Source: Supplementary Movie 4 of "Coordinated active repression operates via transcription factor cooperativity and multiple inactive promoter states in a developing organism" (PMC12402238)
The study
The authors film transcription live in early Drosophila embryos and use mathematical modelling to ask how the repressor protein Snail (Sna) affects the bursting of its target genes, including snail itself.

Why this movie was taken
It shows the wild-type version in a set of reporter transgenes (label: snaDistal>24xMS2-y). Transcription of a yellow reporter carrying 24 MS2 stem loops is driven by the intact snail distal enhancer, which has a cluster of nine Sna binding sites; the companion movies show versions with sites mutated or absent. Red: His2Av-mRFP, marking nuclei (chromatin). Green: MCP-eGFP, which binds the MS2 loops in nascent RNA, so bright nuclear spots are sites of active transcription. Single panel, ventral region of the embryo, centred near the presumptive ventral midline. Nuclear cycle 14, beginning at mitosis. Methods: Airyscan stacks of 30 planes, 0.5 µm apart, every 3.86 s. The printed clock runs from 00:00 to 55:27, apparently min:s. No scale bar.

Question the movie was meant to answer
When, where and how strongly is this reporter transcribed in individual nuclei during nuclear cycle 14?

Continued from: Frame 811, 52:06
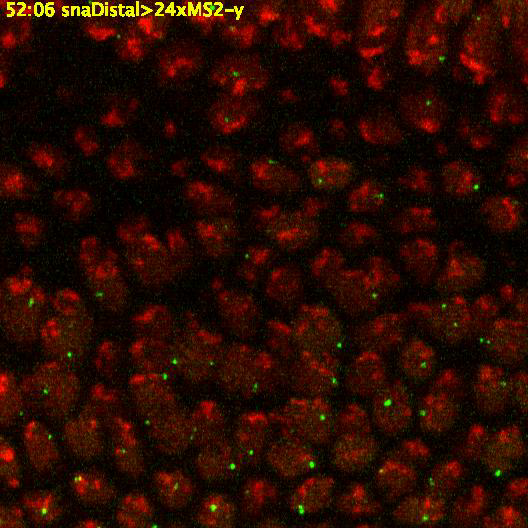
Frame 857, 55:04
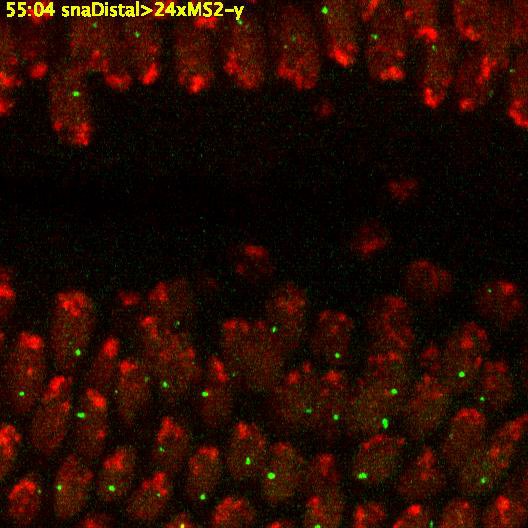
The mesoderm is folding inward, and the flanking tissue is following it. The band of nuclear loss opens from left to right into a nearly continuous gap, leaving only a few dim His2Av patches, mostly to the right, by 55:04. Nuclei on both sides shift toward it, with a shared rightward drift, and look elongated with bright chromatin foci at their gap-facing ends. If those foci are apical heterochromatin, the cells are tilting their apices toward a forming ventral furrow. This strengthens the gastrulation reading, since focus drift would not orient the two sides in opposite directions. Apical constriction by actomyosin probably drives the pull, though it is not labelled.

Transcription persists where nuclei remain visible: toward the lower left, one promoter strengthens from a faint MCP-eGFP spot at 52:06 to a bright one by 53:31, and stays active. Many spots lie away from the foci, consistent with the known Rabl arrangement of centromeres apically and arms basally. Intact Snail sites therefore still permit bursts, while the silence in the gap remains uninterpretable.

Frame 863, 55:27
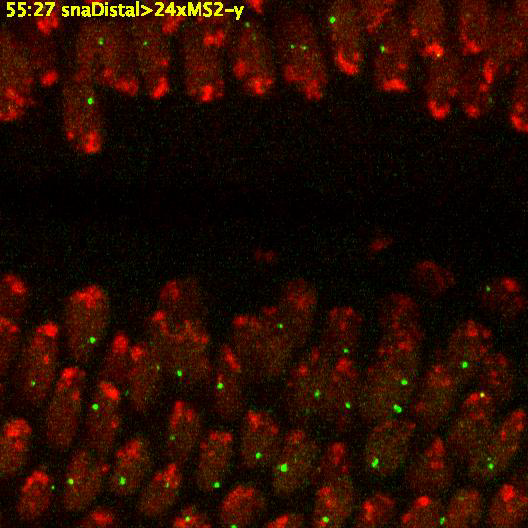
The mesoderm keeps folding inward, and flanking cells close on the midline from both sides. In 23 s nuclei above the gap move down and those below move up by similar amounts, together narrowing the distance by a little over half a nuclear width. The rightward shift they share is larger on the left than on the right, so the tissue is deforming as well as drifting. Meanwhile the last His2Av patches in the gap shrink or vanish, as expected if the remaining midline nuclei are leaving the imaged depth. Apical constriction along the midline is probably pulling the neighbours in.

Most visible MCP-eGFP spots persist through this movement. One at the left dims within seconds and partly returns, too briefly to call a burst, and a faint one above the gap shows as two, probably sister chromatids.

The movie thus ends with transcription continuing at the furrow's flanks. With intact Snail sites, output began asynchronously, spread widely, then weakened without a field-wide shutdown; only comparison with the site mutants can assign that weakening to Snail.

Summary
In the fly blastoderm, Dorsal and Twist are known to activate snail in the presumptive mesoderm, and Snail protein feeds back on snail's own enhancers. The movie follows the distal enhancer, with its Snail sites intact, in nuclei restarting transcription after mitosis. Anaphase swept inward and finished by about 01:09, with no MCP-eGFP spots. The daughters then decondensed their chromatin while the nuclear layer spread and recoiled. The first persistent spot appeared near 04:07. About 30 nuclei were active at 06:49 and a clear majority by 13:46, mostly with one spot each, as expected for a single reporter copy. Neighbouring promoters then brightened, faded and re-fired independently, which fits bursting, and output peaked at about 24–28 min. Active spots then dimmed, by roughly an eighth between 33:42 and 40:31, and the share of active nuclei fell from about two-thirds to one half by 47:05. Snail, falling activator input, bleaching and nuclear depth may all contribute. From 49:39 midline nuclei left the imaged volume, probably into the forming ventral furrow, while flanking nuclei kept transcribing to 55:27.

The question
The movie answers this partly. When: the reporter was silent through mitosis (00:00, 01:24), restarted from about 04:07, with a median onset near 9 min, and reached most nuclei by 13:46. Where: activity was scattered at first (06:49) but denser in the upper part of the field, near where the furrow later formed, then covered nearly the whole field (33:42). At 55:27 it persisted in the furrow's flanks, but the midline gap cannot be scored. How strongly: nuclei differed widely and fluctuated over minutes; spot brightness declined after about 30 min and the number of active nuclei after about 43 min. The brightest spots are saturated, so burst size, frequency and duration need the original data. Snail's contribution cannot be assigned here: in the companion snaDistalMut movie spots also dim and disappear late, so such weakening need not depend on intact sites. These are single embryos, not aligned in age, and a measure of Snail protein is missing.

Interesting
First, nuclei toward the future furrow tended to start earliest: about two in five of those in the upper part of the field were active by 06:49, against one in seven below. Distance from the last divisions predicted onset poorly, since nuclei far from them could be just as late. A higher Dorsal or Twist level near the midline could explain this. Confidence is low to moderate, from one embryo; mapping onset against Dorsal level and division time in many embryos would test it.

Second, single spots repeatedly resolved into two adjoining ones (17:29, 26:45, 38:20, 55:27). These are probably replicated sister chromatids, so some apparent bursts may sum two promoters. Confidence is moderate; marking the locus with a DNA tag such as ParB and analysing each sister separately would test it.

Third, His2Av foci on both sides of the gap faced it at 55:27, while many spots lay away from them. Flanking cells are probably tilting toward the furrow with Rabl-arranged chromosomes, and they keep transcribing as they do so. Confidence is fairly high for tilting, moderate for Rabl; membrane and centromere markers with deeper stacks would test both.

